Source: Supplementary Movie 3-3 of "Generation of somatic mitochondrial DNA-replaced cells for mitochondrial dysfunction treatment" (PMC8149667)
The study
The authors lower the mitochondrial DNA of cultured human fibroblasts with a mitochondria-targeted endonuclease (XbaIR), then add isolated mitochondria from other human cells, and test whether the donor mtDNA is taken up and kept.

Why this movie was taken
It is a control in a set comparing cells with reduced mtDNA, untreated cells and mock transfectants. Here, normal human dermal fibroblasts (NHDFs) that received a plasmid without the endonuclease are cultured with isolated mitochondria. Red is DsRed2 in the matrix of the added mitochondria (donor line probably EPC100); it marks their protein, not their DNA. Single panel, phase contrast with red overlay, one image every 30 min from the start of coincubation; printed clock 0 to 143 h. Scale bar 250 µm.

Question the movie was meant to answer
Where does the red signal lie relative to the cells, and how do its amount and distribution change, if at all, over six days?

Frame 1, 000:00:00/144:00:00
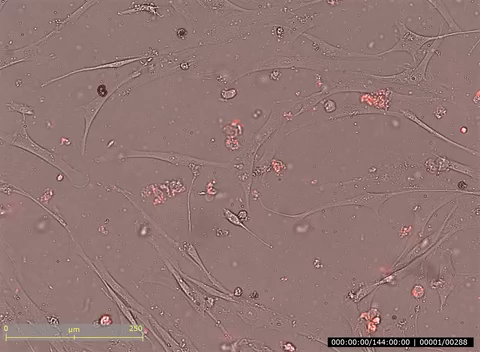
Dermal fibroblasts are adherent, crawling cells that run their own mitochondrial network, normally renewed by growth, fusion, fission and mitophagy. Which recipients these are is uncertain. File order suggests Movie 4, patient-derived 7S fibroblasts whose mtDNA was deliberately lowered, more than the mock-transfected normal cells named in the background, so stress and low energy supply must stay in mind. The experiment asks what such cells do with donor mitochondria placed outside them. In other cells, isolated mitochondria can enter by macropinocytosis (PMC4190914, PMC5634993), and may then escape into the cytoplasm or be degraded in lysosomes. DsRed2 follows donor matrix protein only, and because it is a durable protein, its persistence would not prove that a mitochondrion, or its DNA, survives.

At the start, the fibroblasts are attached and sparse, with long spindle or broad, thin bodies and open substrate between them, so they have room to migrate and divide. Small round, granular bodies among them are probably dead or detached cells and debris, perhaps left by transfection. The donor material is mostly aggregated: DsRed2 marks granular clumps, some tens of micrometres across and far larger than single mitochondria, lying in the gaps or against cell edges. A few touch or overlie fibroblasts, but this view cannot separate attachment from uptake. No fibroblast shows a labelled network through its cytoplasm, as expected before uptake has had time to occur.

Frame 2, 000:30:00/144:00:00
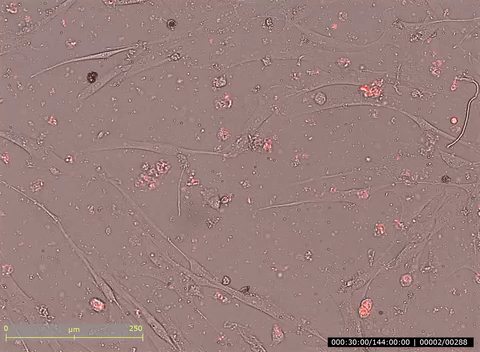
Donor material is probably still settling out of the medium, so the fibroblasts now meet it over more of their surface. Within 30 minutes fine particles have appeared across cells and bare substrate alike, a pattern that fits sedimentation better than cell-driven gathering, although a focus shift could reveal some of them. Most show no clear DsRed2, so they may be debris, unlabelled membrane or mitochondria too dim to detect. One newly arrived DsRed2 clump lies on or against a long fibroblast, which is contact but not evidence of uptake. Larger clumps mostly stay put, and one near the lower-right fibroblasts now looks like a compact, two-lobed body, perhaps rearranged donor material or a dead cell carrying label.

The fibroblasts are already remodelling: the small central spindle cell has lost its long process, probably by retraction or partial detachment, and the long fibroblast has straightened its tapering end. No cell yet shows a labelled cytoplasmic network.

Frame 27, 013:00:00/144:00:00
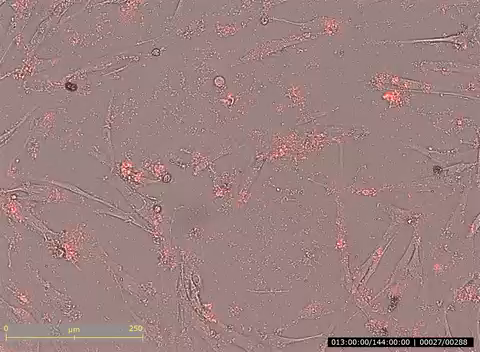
The crawling fibroblasts now appear to be gathering donor material and breaking up its clumps, and one has probably divided. At 30 minutes fine particles lay everywhere; by 13 h granules lie mostly in spindle-shaped patches that match cell bodies, with cleaner substrate between, so contact and traction have probably overtaken sedimentation. Several compact DsRed2 clumps have spread into granular fields, including the two-lobed body, which had lost its form by 2.5 h. By contrast, one clump beside a round body near the centre, with no obvious fibroblast on it, has stayed compact.

A cell at lower right was rounded at 8.5 to 9 h and had become two joined bodies by 9.5 h, which then elongated together. Rounding for about an hour followed by two bodies fits mitosis.

DsRed2 along cells is punctate, not a filamentous network, which fits surface-bound particles, endocytic vesicles, or both; this view cannot separate them. Recipients should not make DsRed2, so the apparent rise probably reflects gathering or settling. Compression blurs the intervening hours, hiding many cells at about 4 to 8 h and making the late step from 11 to 13 h unreliable as a rate.

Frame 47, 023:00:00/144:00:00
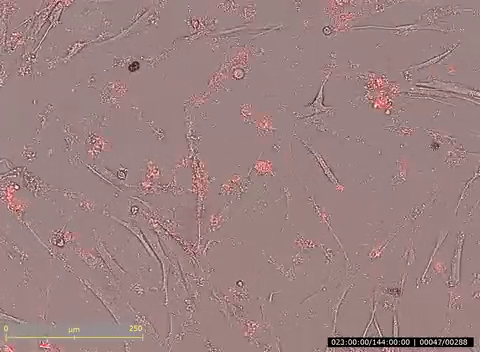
The fibroblasts are sweeping donor material into fewer, denser patches, and they also rearrange those patches. Bare substrate, still dusted with fine particles at 13 h, is much cleaner by 23 h. The large central DsRed2 field contracted into a compact mass by about 16.5 h, then opened out by 19.5 h, and granules now line a long spindle cell there. I described clumps as breaking up; remodelling in both directions fits better.

Traction from migrating cells is the likely driver. A dark round body on the left lies along a fibroblast at 19.5 h and ends up about 100 µm away, suggesting that cells haul surface-attached cargo. Contact is not always lasting: the compact left-hand clump had a fibroblast process on it at 16.5 to 18 h, but now shows no obvious cell attached. Several spindle cells carry little DsRed2, so loading is uneven. The label remains punctate, with no convincing overall gain or loss; some uptake is possible but unproven.

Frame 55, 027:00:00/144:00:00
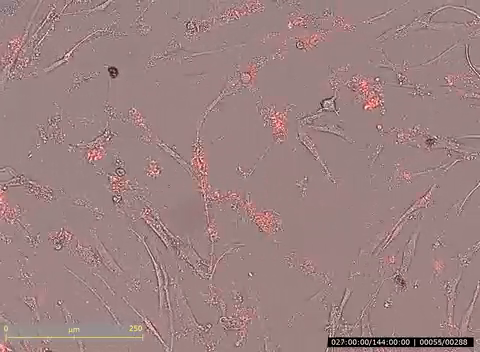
The fibroblasts are pooling donor material by moving and reconnecting, and some are shifting it along their own length. Beside the central loaded spindle cell, separate DsRed2 patches joined between about 25 and 26.5 h into a granular strand running from that cell to a dense mass. A thin process had reached out from one of these clumps by 24.5 to 25 h, so at least one patch is probably a moving cell hidden under granules, not free aggregate. My "swept" patches may therefore include heavily coated cells.

The process above the central cell, speckled at 23 h, is nearly bare by 27 h, while granules remain dense on the body. Rearward surface flow or inward transport of vesicles could each do this. The dark body on the left, shifted by about 40 µm, now sits at the tip of a fibroblast process, supporting hauling of attached cargo. The triangular cell contracted as another elongated cell appeared beside it, but no division is resolved. DsRed2 stays punctate, with no clear overall gain or loss.

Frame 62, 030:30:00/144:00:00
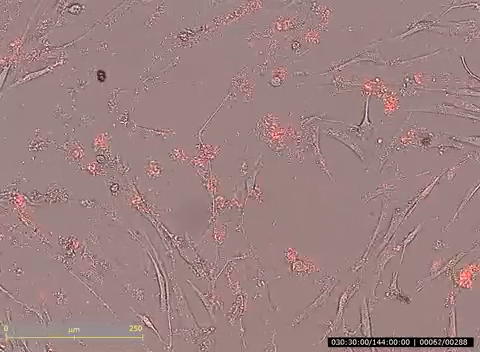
The most mobile donor material appears to be riding on crawling fibroblasts, and one fibroblast divides. The dense DsRed2 mass at the end of the central strand compacted by 28 h, showed a spindle-shaped cell body or process at its edge by 29 h, then travelled roughly 90 µm from its 27 h position, breaking away from the strand. This strengthens the hidden-cell reading and shows that pooling is reversible.

The contracted triangular cell respread and extended a process that met the neighbouring DsRed2 clump by about 29.5 to 30 h. That is active contact, but no label is seen passing along the process. On the central loaded cell, the granular coat has bunched into separate clumps. The left-hand dark body, now without its process, moved only about 20 µm, consistent with lost traction.

A bright mass entered from the right edge after 27.5 h, so it adds local signal without implying uptake. A lower-right spindle cell was fully round at 28.5 h, became two joined bodies by 29 h, and by 30 to 30.5 h these had parted as two short cells moving away from each other. That sequence is a mitosis, so at least this recipient can still complete the cell cycle; neither daughter carries obvious DsRed2. Elsewhere DsRed2 remains granular, not a cytoplasmic network.

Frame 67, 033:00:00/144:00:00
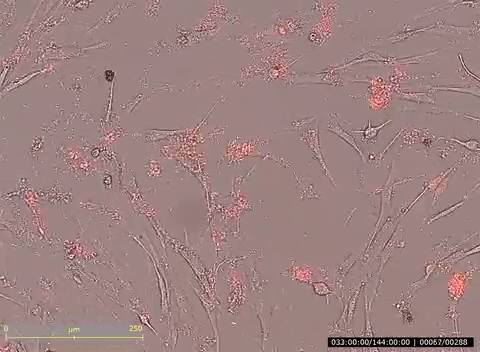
The fibroblasts are making and breaking contact with donor material, and handling it leaves little visible label in the cells that let go. The triangular cell kept its process on the DsRed2 clump until about 32.5 h while two clumps drew together and shifted toward it, which fits traction. By 33 h it had released and become star-shaped, with no obvious DsRed2, so at least 2.5 h of contact gave no visible transfer.

The large central granular field opened as a hidden cell probably stretched out. A curved, speckled process extended from about 32 h, while most DsRed2 stayed in a clump that moved the other way. The process's granules are largely unlabelled, so a granular coat does not by itself mean donor label. Near the lower centre, a smooth cell emerged beside its clump and became compact, with the label outside its body.

The left-hand dark body barely moved until a fibroblast process reached it at 32.5 h, then shifted about 12 µm, strengthening the hauling reading. Hazy DsRed2 over one right-hand spindle cell could be out-of-focus aggregate; no network is visible.

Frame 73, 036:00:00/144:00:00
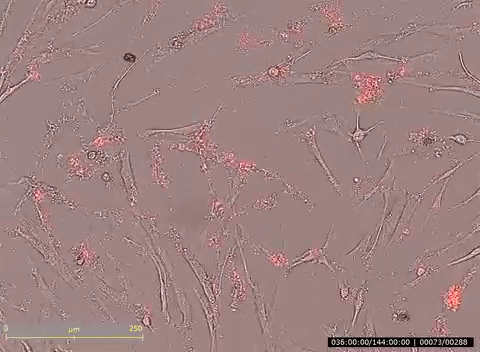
The fibroblasts are still pulling donor clumps into new shapes, and one that let go this time may have kept some label. The compact cell at lower centre stretched against its DsRed2 clump by about 34 to 34.5 h, drew the clump roughly 50 µm, then parted by 36 h as a branched cell with faint DsRed2 over its body. That tempers my earlier view that handling leaves little label, though adhering granules would look the same as uptake.

Above it, the clump I saw moving away from a speckled process was drawn out along that process into a spindle from about 34.5 h, probably as the hidden cell elongated beneath it. The star-shaped cell reached back toward the bright upper-right clump, still without obvious label. After about 34 h the dark body moved with an advancing process, so cargo can travel outward as well.

The hazy right-hand label followed a cell that shortened and respread, making a chance out-of-focus aggregate less likely. No filamentous network is visible.

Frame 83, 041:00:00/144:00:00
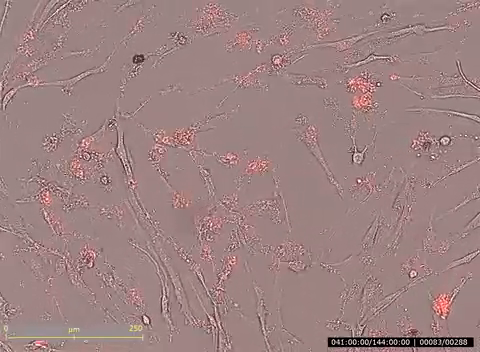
Fibroblasts are now drawing donor clumps away from one another and dividing them. At lower centre, another spindle fibroblast reached the clump by about 37.5 h. Its body and the clump then moved together until 40 h, carrying DsRed2 about 60 µm toward the central cells, which fits contraction of an attached cell. By 41 h that compact clump is gone and only a weakly labelled granular patch is obvious there; dispersal explains this more readily than rapid degradation. The branched cell that had seemed to keep faint label turned into a granular patch with little DsRed2, weakening that hint of retention.

Elsewhere, the central strand parted into two clumps, and another patch stretched into a thin tether with its label at the tip. The star-shaped cell withdrew about 40 µm, trailing two thin processes, as the large clump above it pinched into two lobes; traction is possible, but the cell still lacks obvious label. A right-hand fibroblast rounded, which could precede division or detachment. DsRed2 remains punctate, with no clear overall change.

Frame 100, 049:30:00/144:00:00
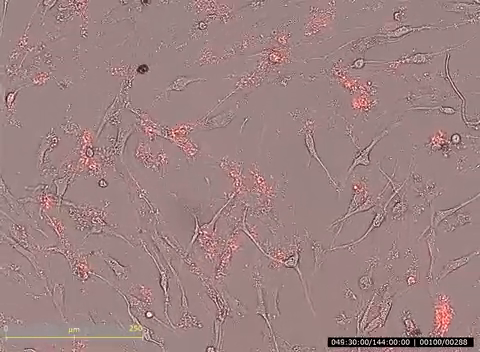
The fibroblasts are elongating out of their granular coats, often leaving DsRed2 beside a smooth body. A broad, nearly unlabelled cell spread from the central mass by 42.5 h and kept the label at its base through 49.5 h. A speckled extension below that mass shortened from about 46.5 h and became a compact labelled arm, probably by contraction of an attached cell.

At lower centre, the patch that had looked nearly unlabelled brightened by 42.5 h, and a branched cell then emerged against the label. This weakens my use of its fading as evidence of loss; regathering or a focus change fits better. The thin tether was no longer visible by about 46.5 h, but its tip clump was not stranded: it travelled back roughly 80 µm toward the patch it had come from, dimming somewhat on the way, and joined it by 49.5 h. Steady movement without a visible process suggests a hidden cell beneath it, or a tether too thin to see.

The star-shaped cell lengthened, still without obvious label, while the two-lobed clump above stretched, so other cells probably pull on it too. The brightest lower-right clump drew out into a spindle, suggesting a cell within. Label stays granular; no network is visible.

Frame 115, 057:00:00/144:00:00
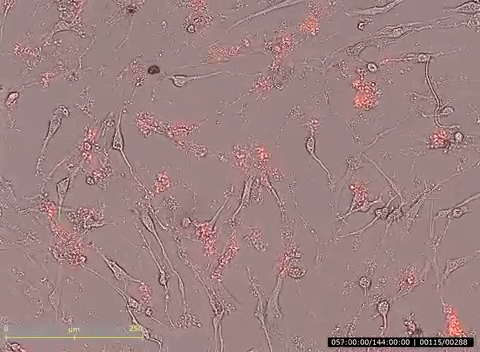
The fibroblasts are pulling their processes off the donor masses, and tension within the network redistributes the clumps rather than dissolving them. The broad, nearly unlabelled cell beside the central mass faded between about 52 and 53 h, and the thin process linking that mass to the upper cells had gone by 56 h. Both left sparse granules with little DsRed2, probably shed as the cells retracted, though extreme thinning or detachment is possible for the broad cell.

Just below, a loose patch condensed and travelled about 50 µm to the process of a newly smooth spindle cell. Its motion began before clear contact, so a hidden cell may have carried it. Toward the lower centre, two patches merged while smooth cells lengthened from beneath, keeping label at their ends. At lower left, two more joined.

At right, an inert-looking fibre swung its end onto a fibroblast, which fits hauling of cargo that is not mitochondrial. DsRed2 remains punctate, with no convincing overall loss and no network.

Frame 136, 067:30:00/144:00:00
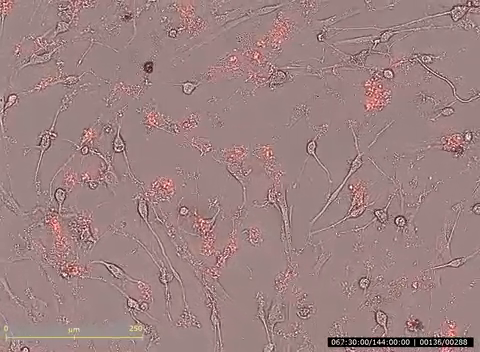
The fibroblasts are dividing the central donor mass among themselves while others assemble scattered patches, so traction keeps redistributing the label. The mass's two lobes had parted by 67.5 h. The right-hand cell slid about 50 µm away along a granular trail and the left-hand cell thinned into a Y shape, but most DsRed2 stayed at their upper ends. Above them, separate patches lined up into one band, beside which a rounded granular cell became visible.

At right, a long, smooth spindle cell took shape from thin processes between about 60.5 and 64 h, with no obvious label despite a DsRed2 clump nearby. Proximity alone is evidently not enough for visible loading. A neighbouring cell stayed round from about 62 h, longer than mitotic rounding usually lasts in cultured fibroblasts, so detachment or death is more likely.

At lower right, one labelled patch scattered into weakly labelled granules and the brightest clump faded. Dispersal, movement out of view or focus could explain this as well as degradation. No network is visible.

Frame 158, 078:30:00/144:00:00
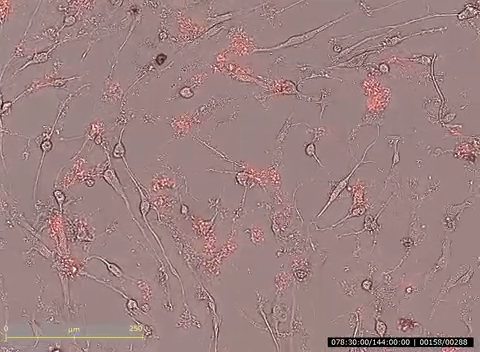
The fibroblasts are rejoining donor masses that they had split, so the parting of the central mass was temporary. The Y-shaped left-hand cell put out a side process by about 71 h, became coupled by a granular strand to the clump up and to its left by 73 to 75 h, and drew its body into its own DsRed2 patch. By 78.5 h that patch had fused with the right-hand lobe, while the strand had thinned to a nearly bare process and its clump had compacted, as tension and retraction would produce. The spindle cell below the right-hand lobe is no longer distinct from weakly labelled granules, so it may have detached, died or thinned.

The upper band now stretches onto the rounded granular cell, whose body carries punctate DsRed2, either adherent or internalised. The persistently round right-hand cell became shrunken and granular, supporting death. The fading lower-right clump slipped toward the field's edge, favouring movement over degradation. No network is visible.

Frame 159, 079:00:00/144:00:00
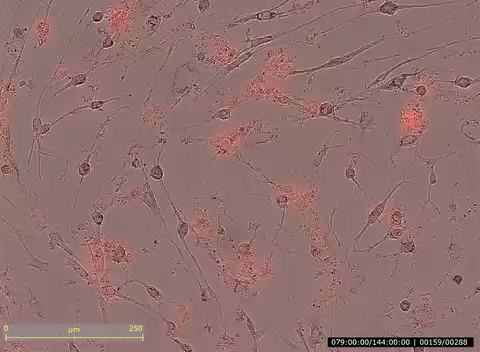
The fibroblasts were probably disturbed by handling, such as a medium change, rather than making a new move of their own. The whole population shifts by about 85 µm in one direction within 30 minutes, far too fast and uniform for crawling, while most cells keep their shapes, neighbours and even thin processes. Their adhesions evidently withstood the disturbance.

What did not stay is informative. The dark body that fibroblasts had been hauling is gone from its expected place, supporting the reading that it was loosely held surface cargo. The small isolated DsRed2 clump below and to the right of the central mass is also missing, and the clump against the right-hand spindle pair has dwindled, leaving a rounded cell with faint label there. Washing off fits better than sudden degradation. The large central, upper and upper-right masses remain, so they are more firmly attached, which does not prove uptake.

Focus also changed, making DsRed2 hazier, so brightness cannot be compared across this step. No network is visible.

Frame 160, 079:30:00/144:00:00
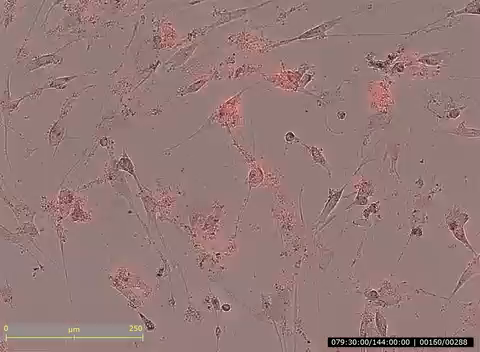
The fibroblasts have changed shape markedly since the handling disturbance, and not all in the same way. The whole population moves back by about 75 µm, opposite to the previous shift, leaving the field within about 20 µm of where it was at 78.5 h, so the dish or stage was displaced and then returned. Relative to their neighbours, some cells contract: the loaded cell at the end of the upper band pulls in and loses its long right-hand processes, and the spindle and rounded cells above the brightest clump become a dark, irregular cluster. Others broaden, including the teardrop cell left of the central mass and a spindle cell near the upper left, and fewer compact teardrop bodies remain. Cooling, shear or fresh medium could trigger contraction in some cells and respreading in others, or a longer pause than the clock implies could hide slower changes. Many cells therefore did not come through the disturbance unchanged.

The clump above and to the left of the central mass has moved about 60 µm and now shows a triangular cell body within it, while the central mass keeps its rounded cell beside the label. The lower-left mass is now separate patches. The large masses persist, supporting firm attachment. Sharper focus makes the label look granular again, so the earlier haze was optical; no network is visible.

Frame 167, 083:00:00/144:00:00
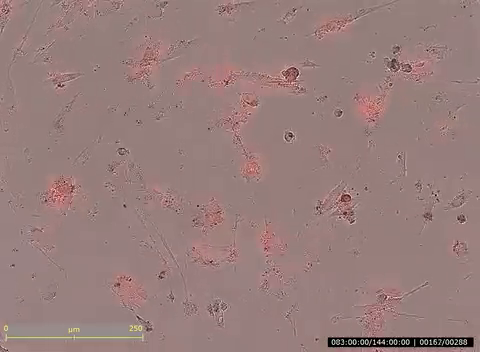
The fibroblasts respond unevenly in the hours after the handling disturbance: a few contract or round up, and others begin to extend. The loaded triangular cell and the cell below it draw into compact DsRed2 patches and lose visible processes, while the cell at the end of the upper band rounds by 80.5 to 81 h. It is still round at 83 h, so a stress response or early death is more likely than division, though a delayed mitosis is possible.

Many unlabelled spindle cells appear to fade to sparse granules, but this is poor evidence that they contracted or detached. Fine detail drops by about 40% across the whole image in one step at 80 h, a similar loss hid attached cells at about 4 to 8 h before they reappeared, and the faint outline of a long cell left of centre stays in place throughout. Thin processes may have been lost to view in the same way, so only the rounding and compaction of bodies is secure.

From about 81 h a compact labelled patch near the upper right lengthens into a spindle, straight processes appear at lower right by 82 h, and the central patch loosens again. DsRed2 stays with the large masses, consistent with firm attachment or uptake; no network is visible.

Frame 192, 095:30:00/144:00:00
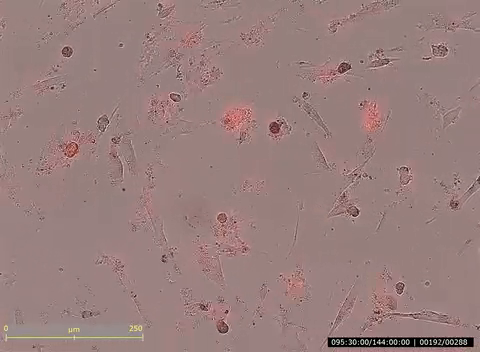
The population is dividing into fibroblasts that show spindle form again and cells that stay rounded. Right of the central mass, a weakly labelled granular patch drew out into a smooth spindle by 91.5 h, and others followed. Image detail recovers only gradually over the same hours, so some of these spindles were probably attached all along and merely hidden, and the rate of re-extension cannot be read from their return. The rounded cell from the upper band stayed round and was carried roughly 100 µm, at first beside a DsRed2 clump that later separated. About 15 h of rounding argues strongly against mitosis; a dying cell hauled by a neighbour fits better. Several other round bodies also persisted for hours, perhaps from stress.

In the left-hand clump, a round, DsRed2-bearing body, already discernible at 81.5 h and distinct by 85 to 87 h, shifted roughly 80 µm with its granules, more evidence of hidden cells, though the label could coat it. The central strand condensed into one mass. The upper-right spindle and lower-left patch dimmed while other masses stayed bright, so local loss is possible, but dispersal or focus could explain it. No network is visible.

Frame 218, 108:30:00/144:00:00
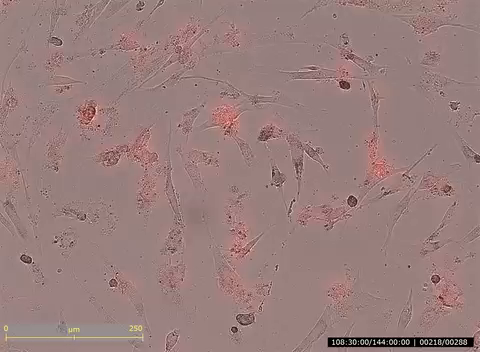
Spindle form is now evident across much of the population, and elongating fibroblasts spread the label again as they migrate. Many more smooth spindle bodies and long processes are visible by 108.5 h; re-extension is the likely cause, though arrivals and improving image detail contribute. One cell below the central mass probably divided: it contracted at 105 h, was round at 105.5 h and had become two smaller round bodies by 106 h, beside a loaded strand.

The right-hand DsRed2 mass stretches along a cell and shifts by nearly 90 µm, while the lower-central one condenses and is then drawn into a chain. A dark body near the upper right travels about 150 µm away by 100 h, returns by 104 h, then reverses twice more, with a labelled spindle cell beside it. The near-stationary central mass rules out stage drift, so a cell reversing direction probably carries it.

At lower right, a patch becomes compact and bright at 100 to 102 h around a rounded cell, then moves on and later spreads and dims, showing that packing can change brightness without gain or loss of label. The left-hand labelled body remains round after 20 h, favouring stress or death. DsRed2 stays granular, with no network.

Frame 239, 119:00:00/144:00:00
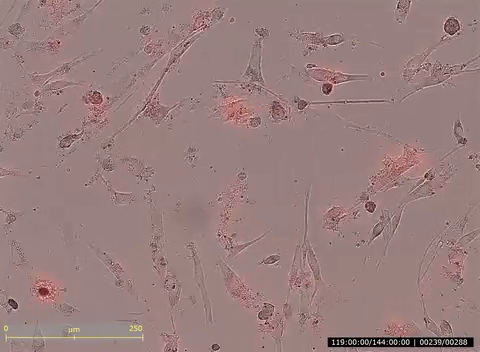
Recovery is not lasting for every fibroblast. The spindle cells right of the central DsRed2 mass converge by about 114 h and draw into dark, granular rounded bodies by 117 h. Renewed contraction or early death could explain this. Smooth spindles elsewhere show that others remain extended.

Crawling cells still redistribute label. The lower-central patch gathered at 112 h, was stretched into a strand of over 200 µm joining the right-hand cells by 114 h, and parted by 117 h with DsRed2 at both ends. A dark round body with DsRed2 around it entered from the left edge by 109 to 110 h and had shifted roughly 200 µm by 119 h, adding local label without uptake.

The left-central patches lost most visible DsRed2, mainly by 114 h; dispersal and degradation both remain possible. Beside the dark body, the upper-right cell now carries punctate DsRed2 within a clear spindle outline, the distribution expected of surface granules or vesicles. No network is visible.

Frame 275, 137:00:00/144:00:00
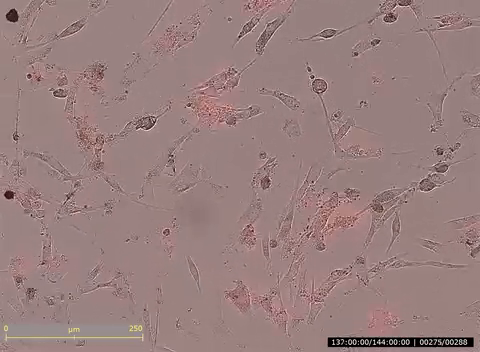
The fibroblasts are now merging the large right-hand donor mass with its neighbour, and a cell lying within label probably divides. The smaller patch moved onto a group of long spindle cells by about 125 h, the larger mass stretched and compacted in turn, and both lay in one continuous DsRed2 band by 134 h, drawn along cells that have elongated beside it.

In the lower-right patch, a cell drew in from 133 h, was fully round at 133.5 to 134 h, and gave two touching bodies by 134.5 h that spread again soon after. That timing fits mitosis, with hazy DsRed2 around both bodies, whether inside them or attached. A round cell inside the large mass at 122 h was gone by 122.5 h without resolved daughters. By contrast, the left-hand labelled body, round for some 50 h, has given way to a dark granular clump, supporting death.

The upper-right spindle cell, which I had described as carrying punctate label, disappeared by 122 h, leaving a persistent round body with little DsRed2, so it no longer supports stable uptake. The dark body at lower left travelled about 185 µm while its label dimmed after 131 h, through shedding or degradation. Remaining DsRed2 is granular, with no network.

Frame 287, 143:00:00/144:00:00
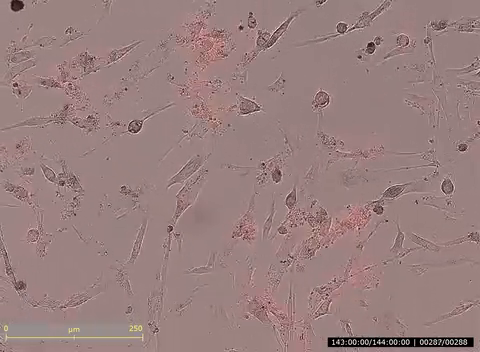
Some fibroblasts are still dividing at six days, while others regather and disperse donor material with no sign that it is being sorted into a mitochondrial network. Near the lower centre, a spindle cell rounded at 140.5 to 141 h and was two small bodies by 141.5 h; just below it, a second cell was round at 141.5 h and paired at 142 to 142.5 h. About an hour of rounding followed by two bodies that begin to lengthen fits mitosis in both, and neither pair carries obvious DsRed2.

A mass entering from the top and the looser patch to its left merged by about 142 h, and their DsRed2 now nearly joins the central mass, which has loosened into scattered granules. The cell on the right flank of that central mass pulled free by 139 to 140 h as a smooth wedge with no obvious label. The left-central patch condensed by 139 h, lost its link to a rounded cell by 141 h, then dimmed as its granules spread, so dispersal explains this fading more readily than degradation. The lower-right patch faded, then reappeared about 80 µm away as a stretched strand, which fits traction.

The upper-right round cell persists. Durable granular label after six days remains compatible with surface attachment, vesicles or both, and says nothing about donor mtDNA.

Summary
Fibroblasts crawl by extending, gripping and contracting, and here they moved the donor material as they did so. At 0 h, DsRed2-labelled donor material lay mostly in a few aggregates beside or against spread cells. Fine particles appeared by 0.5 h, probably by sedimentation, and were concentrated in cell-shaped patches by 13–23 h, leaving cleaner substrate. From 24 h to about 78 h, cells repeatedly stretched, split, carried and rejoined labelled masses. Many smooth spindle cells emerged from granular patches, often leaving the label beside them, so many patches probably contained or covered cells. At 79 h the whole field jumped about 80 µm and at 79.5 h it returned, probably through handling. Some loose cargo disappeared; some cells contracted or rounded and others broadened, while the apparent fading of many cells by 83 h was at least partly lost image detail. Spindles were evident again by 95.5–108.5 h, but some cells rounded by 117 h, and several round bodies persisted, suggesting stress or death. Some recipients still divided: a mitosis was clear at 28.5–30 h and two more at 141–142.5 h, with probable ones near 9.5, 106 and 134.5 h. Masses were still merging and scattering at 143 h.

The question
Partly answered. DsRed2 changed from isolated aggregates (about 2% of the field at 0 h) to more numerous granular patches on or beside cells (about 5% by 12–16 h, 7–8% at 30–40 h, 10% by 76 h), then to fewer, generally fainter patches (about 6% by 134–143 h), while many cells showed no obvious label. Recipients should not make DsRed2, so the rise probably reflects settling, gathering, spreading or material entering the field. The later decline could combine wash-off, dispersal, dilution and degradation; focus and compression changes, especially after 79 h, limit brightness comparison. No frame shows a labelled mitochondrial network, but this resolution could miss one. Surface-bound particles and internal vesicles cannot be separated, and donor mtDNA is not reported at all. File order suggests that these are 7S fibroblasts with lowered mtDNA (Movie 4) rather than the mock-transfected control, so the movie should not be used as that control until this is confirmed.

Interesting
First, most fine granules show little DsRed2 yet gather with cells. They could be preparation debris, dim mitochondria or the cells' own vesicles, and some patches may be flattened cells filled with vesicles. I am confident of the pattern, not its cause. A membrane dye, surface quenching, lysosome labelling and confocal sections, with a no-mitochondria control, would test it.

Second, cells shared and exchanged masses, but prolonged contact often left no visible label: one held a clump for at least 2.5 h, then released it unlabelled at 33 h. Adhesion may be separable from uptake (moderate confidence). Track single labelled recipients, including through division to see whether both daughters keep label, while blocking macropinocytosis or contractility.

Third, the apparent handling step was followed by a mixed response, with some cells rounding and others spreading. Shear, cooling, fresh medium or existing stress could be responsible; the timing is clear, the cause is not, and lost image detail exaggerates it. A sibling recording made a similar there-and-back jump at about 70 h, yet its cells kept long processes. Repeat with logged or sham medium changes, temperature control and death markers, with and without donor mitochondria.

